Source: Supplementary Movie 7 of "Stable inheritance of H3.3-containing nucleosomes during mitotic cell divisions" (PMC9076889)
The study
The authors tag the histones H3.1 and H3.3 at their own genes in mouse embryonic stem (E14) cells with SNAP, a tag that binds a dye covalently. They label the histone present at one moment, wash the dye out, and follow this old (parental) histone in single live cells through a cell cycle, in wild-type cells and in cells lacking or mutated in various histone-handling factors.

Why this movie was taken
It is the wild-type control for a set that also includes Hira knockout and Daxx knockout cells. Red is H3.3-SNAP labelled with TMR for 30 min; H3.3 made after the wash is not labelled. Single panel, one colour, no printed clock. Spinning-disk confocal; each frame is a maximum projection of a z-series with 3 µm steps over 21 µm. Frames were taken every 20 min, for up to 16 h, starting at least 4 h after the wash; this file has 37 frames, about 12 h if none were skipped. Scale bar 10 µm.

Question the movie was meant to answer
In a wild-type cell, what happens over time to the amount and distribution of the labelled old H3.3?

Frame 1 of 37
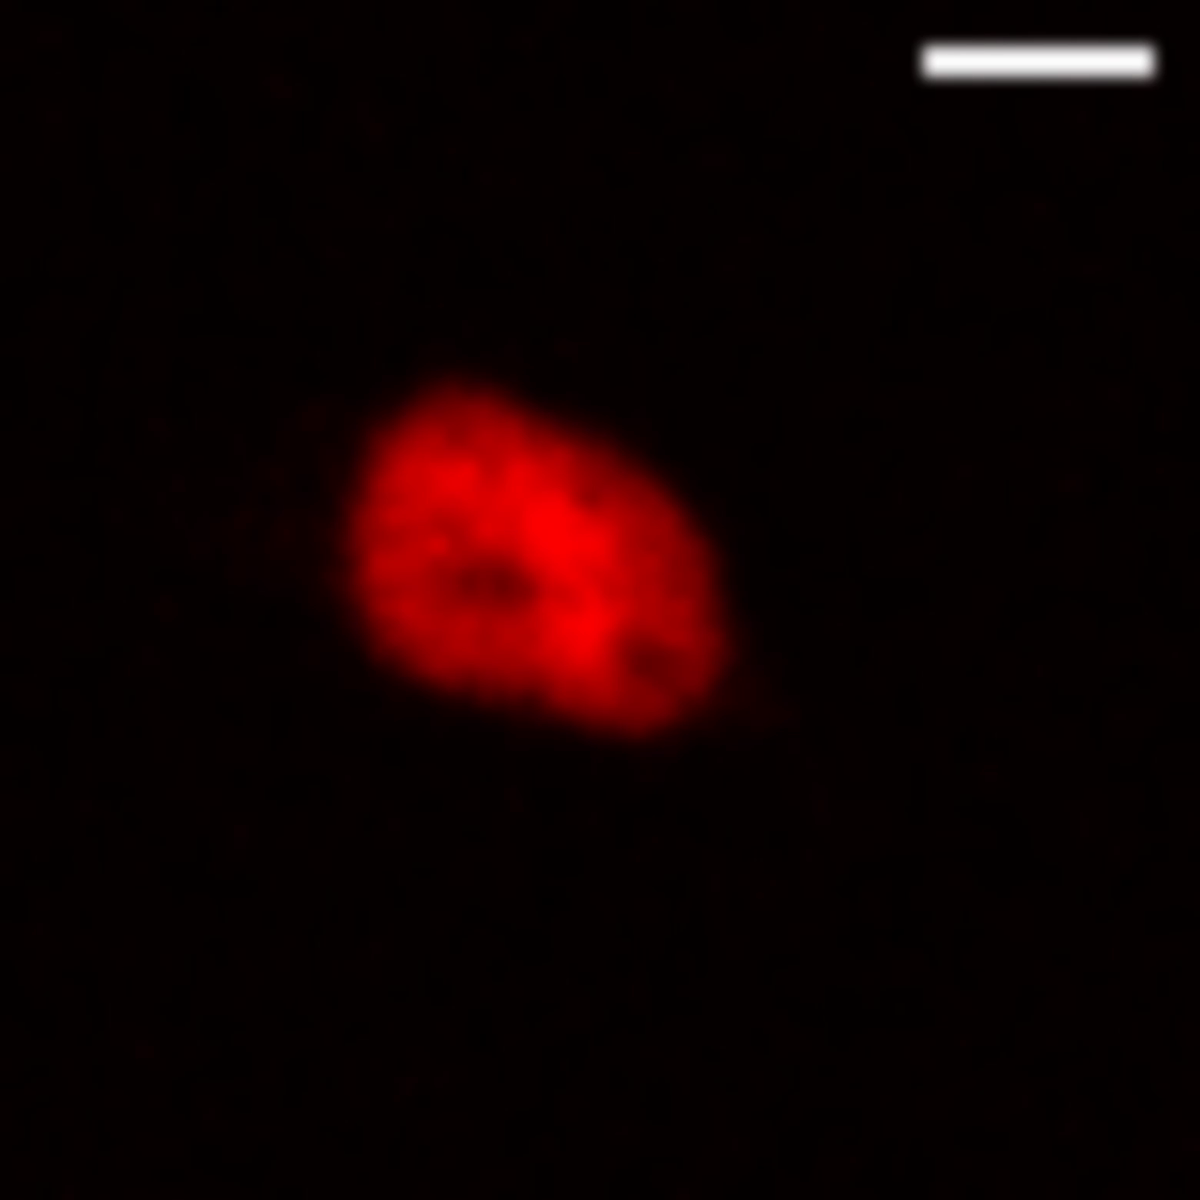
This mouse embryonic stem cell carries old H3.3 in its chromatin, marked covalently by TMR on the SNAP tag. H3.3 made since the wash is unlabelled, so the total TMR signal can only hold or fall, although compaction can brighten it locally. From other work, HIRA deposits H3.3 independently of replication, largely at active genes and regulatory elements, while DAXX with ATRX supplies telomeres, pericentric repeats and retroelements. Old H3.3 can be evicted by transcription and remodelling, and then lost or reincorporated. At replication forks, parental histones are passed to the daughter strands, and mitosis then divides them between two cells. The movie asks how much old H3.3 an unperturbed cell keeps, and where; bleaching could mimic some loss.

The cell is now in interphase: its chromatin fills one smooth-edged nucleus, roughly 15–18 µm long, with no condensed chromosomes. The label is almost entirely nuclear, as expected for histone in chromatin, though this image cannot separate bound from free nuclear H3.3. Two darker, chromatin-poor areas are probably nucleoli. H3.3 is broadly distributed but richer in a band between them, which may be denser chromatin or simply a brighter plane in the projection. Without a replication marker, G1, S and G2 cannot be distinguished.

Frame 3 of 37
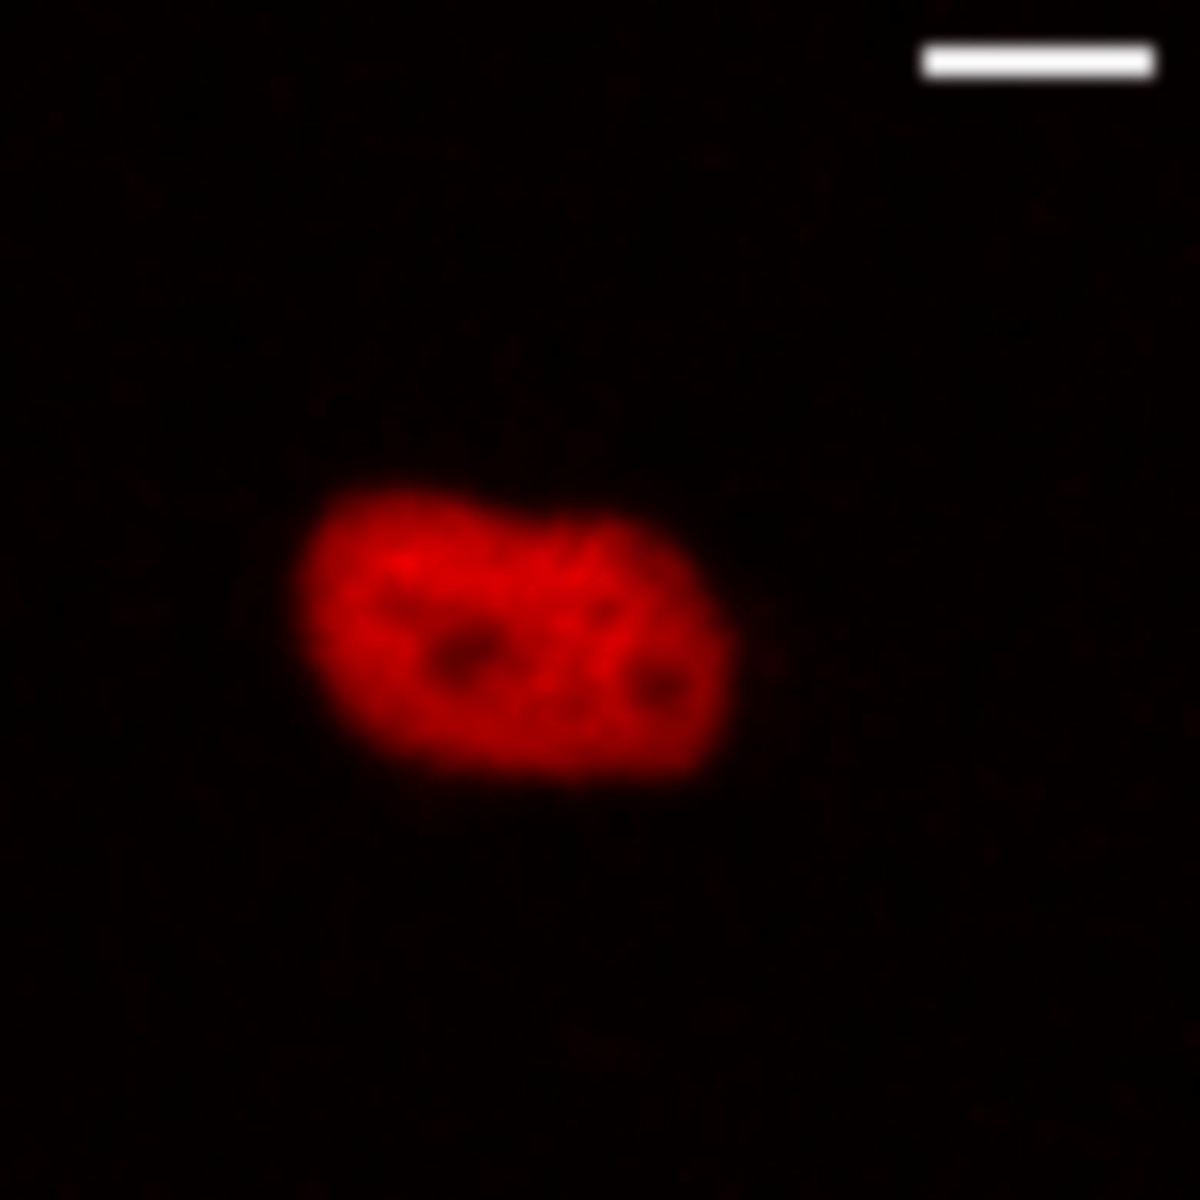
The cell remains in interphase and its nucleus is being turned and stretched, with no loss of old H3.3 over these 40 minutes. The line joining the two probable nucleoli tilts by roughly 20°, so the nuclear interior has rotated. The nucleus lengthens from about 18 to 19.5 µm and the nucleoli move apart from about 7 to 8.5 µm, so the interior is stretched along with it rather than turning as a rigid body. Its outline has also gained a shallow dent on one side. Cytoskeletal forces and cell movement probably drive this, since embryonic stem cell nuclei are known to be soft.

The H3.3-rich band between the nucleoli has already faded by 20 minutes, and the label is now more even. Nuclear tilting or flattening, which changes how much chromatin overlaps in the projection, explains this more easily than eviction from one broad zone, and it weakens the earlier idea that the band was denser chromatin. Mean brightness falls by about 5% while the projected area grows by about 8%, so the same label is spread more thinly. The nucleoli look sharper, but nothing suggests chromosome condensation.

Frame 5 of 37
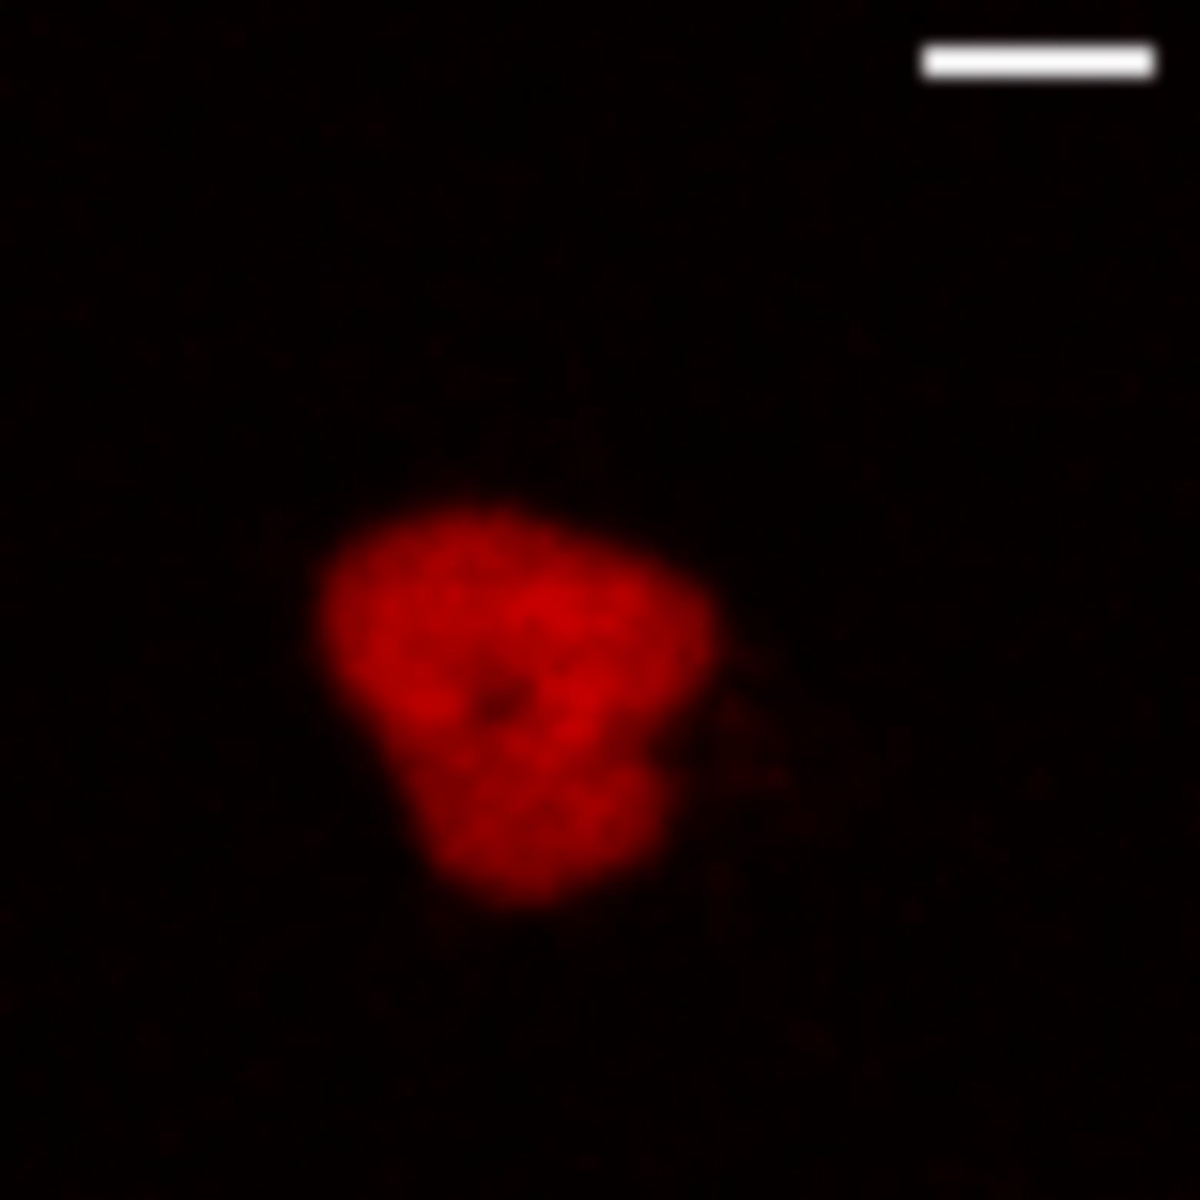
The nucleus is still in interphase and is being strongly deformed, first rounding up and then, within another 20 minutes, pushing out a broad lobe with a deep notch on one flank. It now spans about 17 µm both ways, after being about 19 by 12 µm. Chromatin stays continuous through the lobe and no chromosomes condense, so this is not division. Cytoskeletal forces or squeezing by unlabelled neighbours probably drive it.

Only one probable nucleolus remains clear. The other has most likely turned under or over chromatin in the projection, since disassembly would be unexpected without other signs of mitosis.

Old H3.3 looks dimmer across the whole nucleus because it is spread over more area, not because it is leaving: mean brightness falls by about 9% as the projected area grows by about 11%, and the two cancel. The nucleus has probably flattened. No region is selectively emptied, and the very faint signal beside the notch is too weak to show H3.3 leaving the nucleus; cytoplasm is the likelier source.

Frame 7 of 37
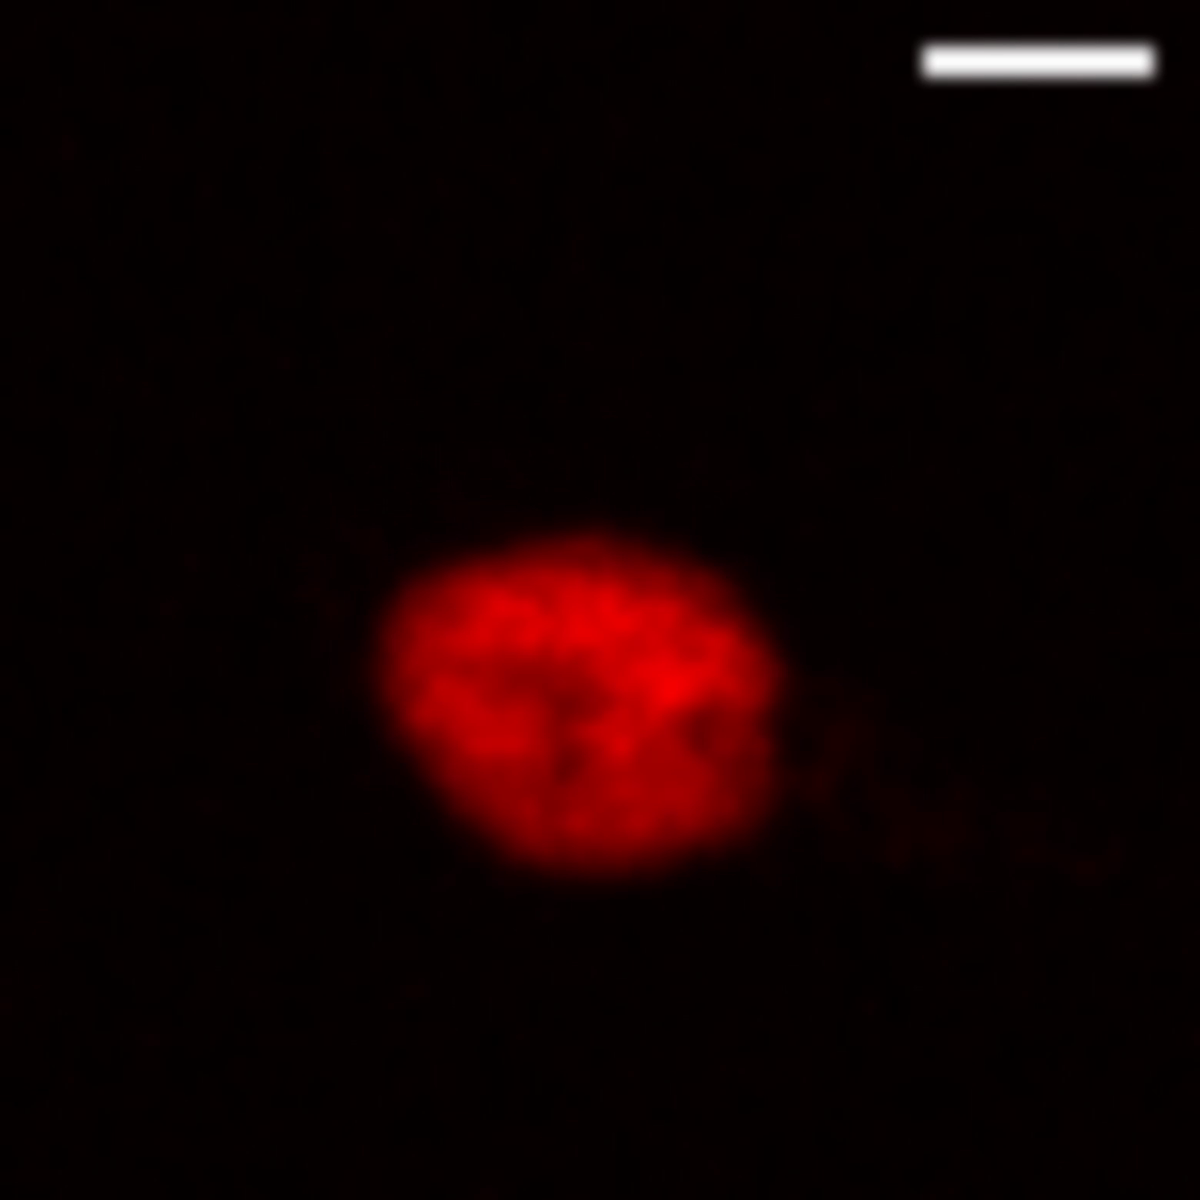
The nucleus has recovered from its deformation while staying in interphase: the lobe drew in and the notch grew shallower within 20 minutes, and by 40 minutes the outline is a nearly smooth oval, about 17 by 15 µm. Such quick recovery suggests that a passing external or cytoskeletal force was released, although the force itself is unseen.

Old H3.3 now looks brighter, especially along one side of the nucleus, as the projected area shrinks by about 8% and mean brightness rises by about as much. Labelled histone cannot be replenished, so its chromatin has been gathered into a smaller projected area, with the side-to-side difference probably due to thickness or focus. The earlier dimming has reversed along with the spreading that came with it.

The label is also patchier, but without separate chromosomes this does not establish prophase. The central probable nucleolus now looks larger and irregular. A second dark area has appeared near the former notch; it could be the hidden nucleolus turning back into view, or a remnant of the fold.

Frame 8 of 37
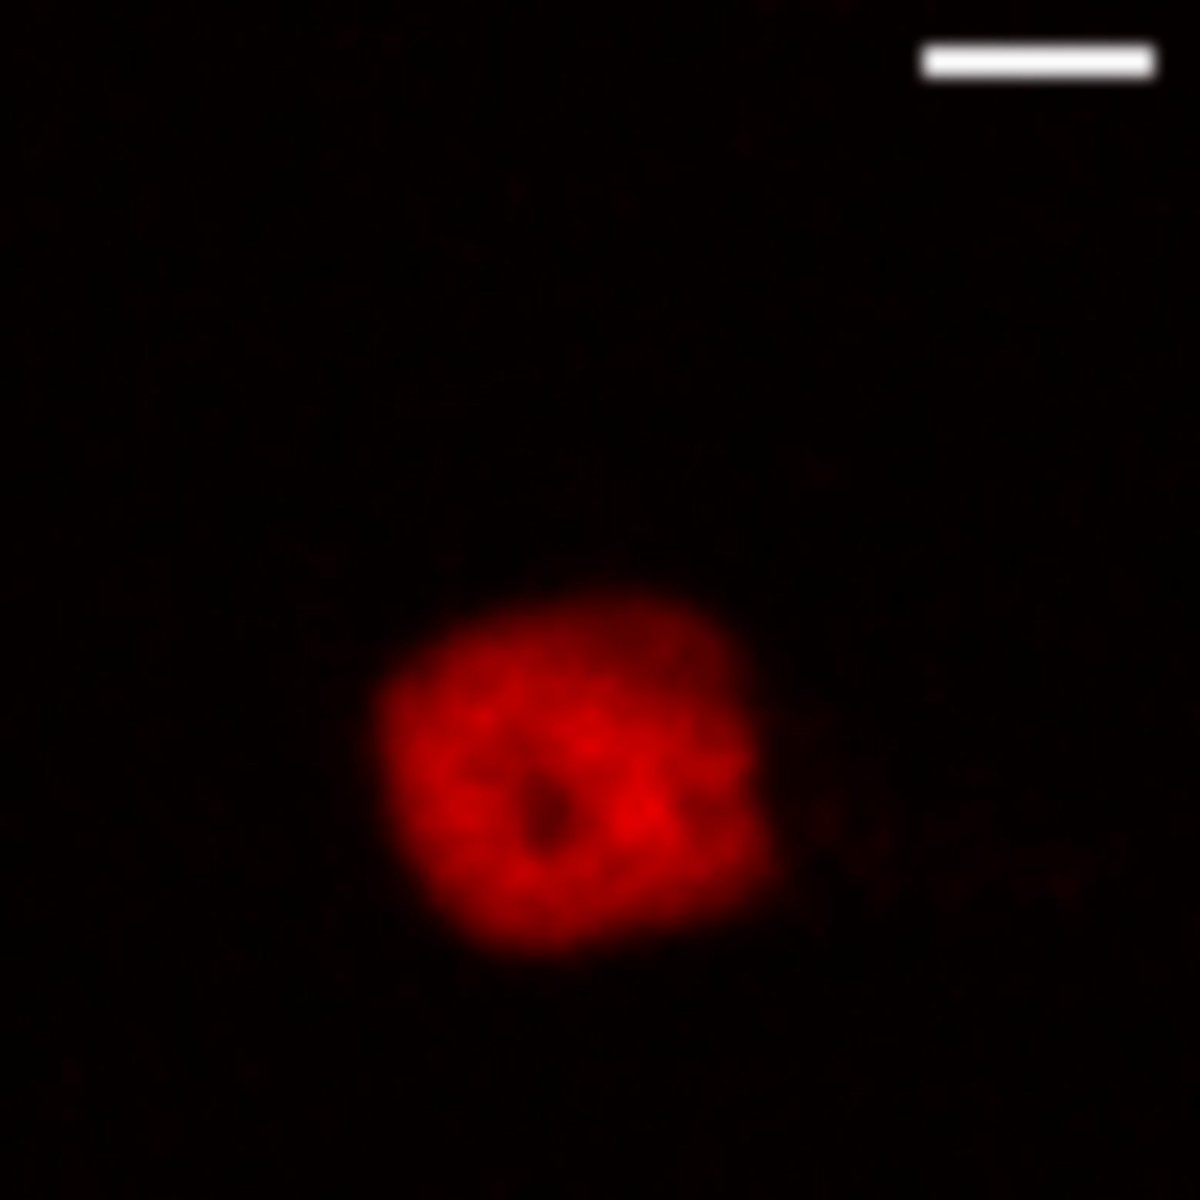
The nucleus is still in interphase and is being pushed and reshaped again, so its smooth oval at the last note was only a pause. In 20 minutes it has shifted about 3 µm, and its outline has become angular, with one flattened flank ending in a blunt corner. Cell movement or renewed cytoskeletal pull could do this; neither is visible here.

The central probable nucleolus is again one compact dark body, 2–3 µm across, so its larger, irregular look earlier was probably overlap in the projection rather than real growth. The second dark area near the flank has become a weak dimple, which leaves its identity open.

Old H3.3 is more even, and the bright zone along one side has gone, leaving a smaller bright patch beside the nucleolus. The dimmer shoulder is probably thinner or out of focus, not chromatin stripped of H3.3. Brightness that rises and falls with nuclear shape gives no clear evidence of net loss yet.

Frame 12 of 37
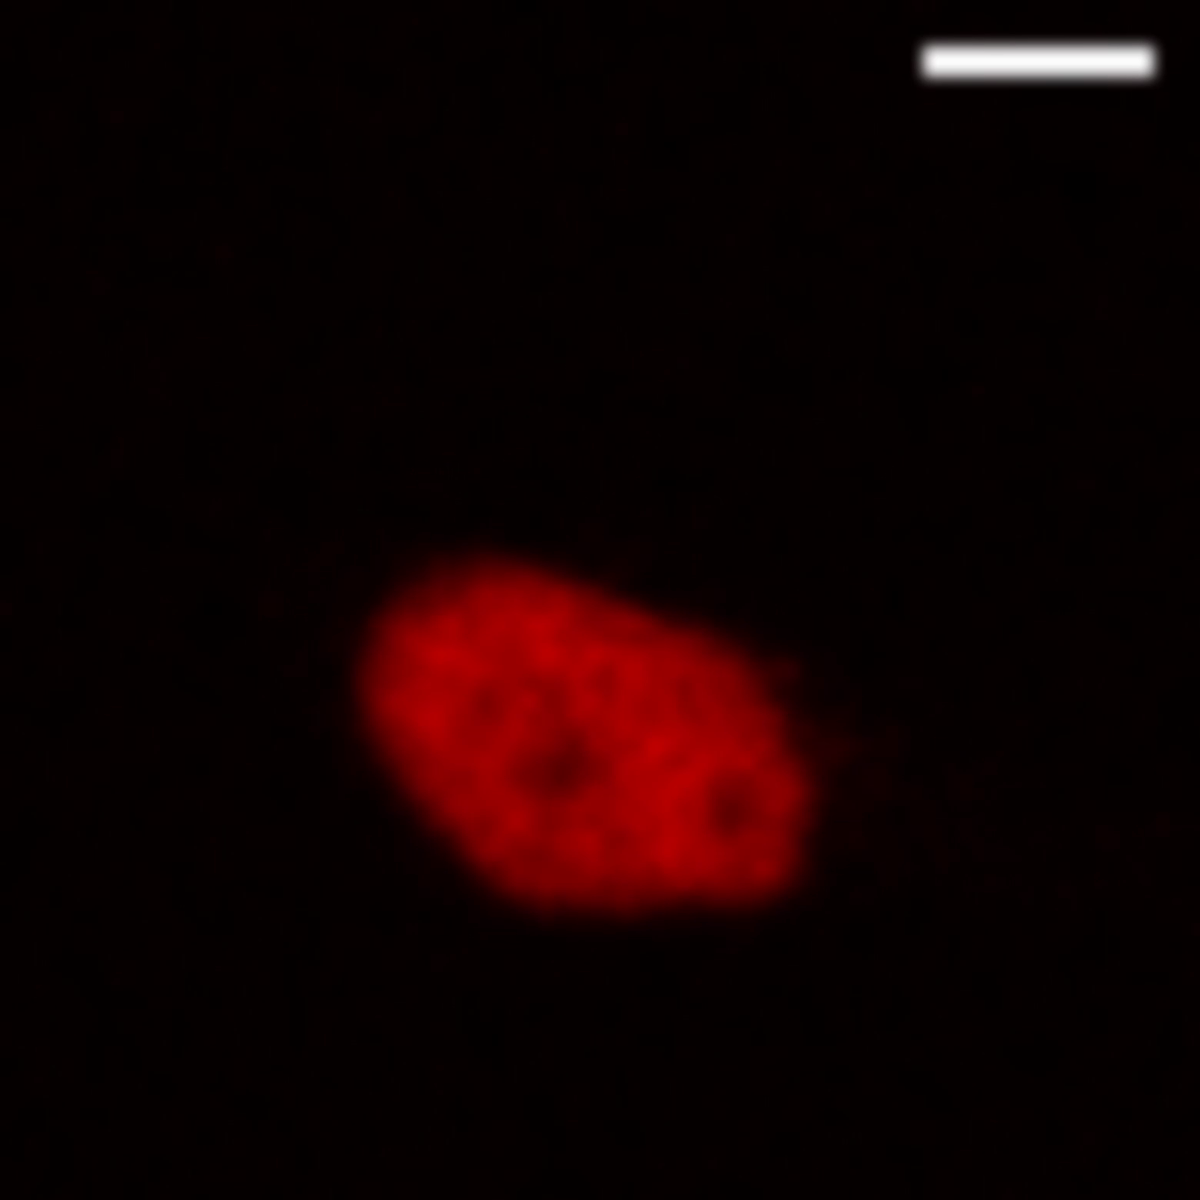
The cell is still in interphase, and over these 80 minutes its nucleus stretches and probably flattens, from an angular body about 17 by 16 µm to an oval about 21 by 13 µm. Its chromatin stays continuous and uncondensed, so elongation is not a sign of mitosis. Cell spreading or migration could pull it out, though neither is visible.

The second probable nucleolus reappears within 20 minutes as a distinct dark body and persists. Its distance from the central one grows from about 6 to 7–8 µm, close to the original spacing, which supports the earlier guess that it had turned out of view rather than disassembled.

Old H3.3 briefly brightens between the nucleoli, then becomes dimmer and more even. The band's return partly revives the idea of denser chromatin there, although overlap could repeat too. The dimming is nucleus-wide and follows the wider outline: projected area grows by about 8% and mean brightness falls by about 5%, so spreading of a constant amount of label explains it without loss of H3.3.

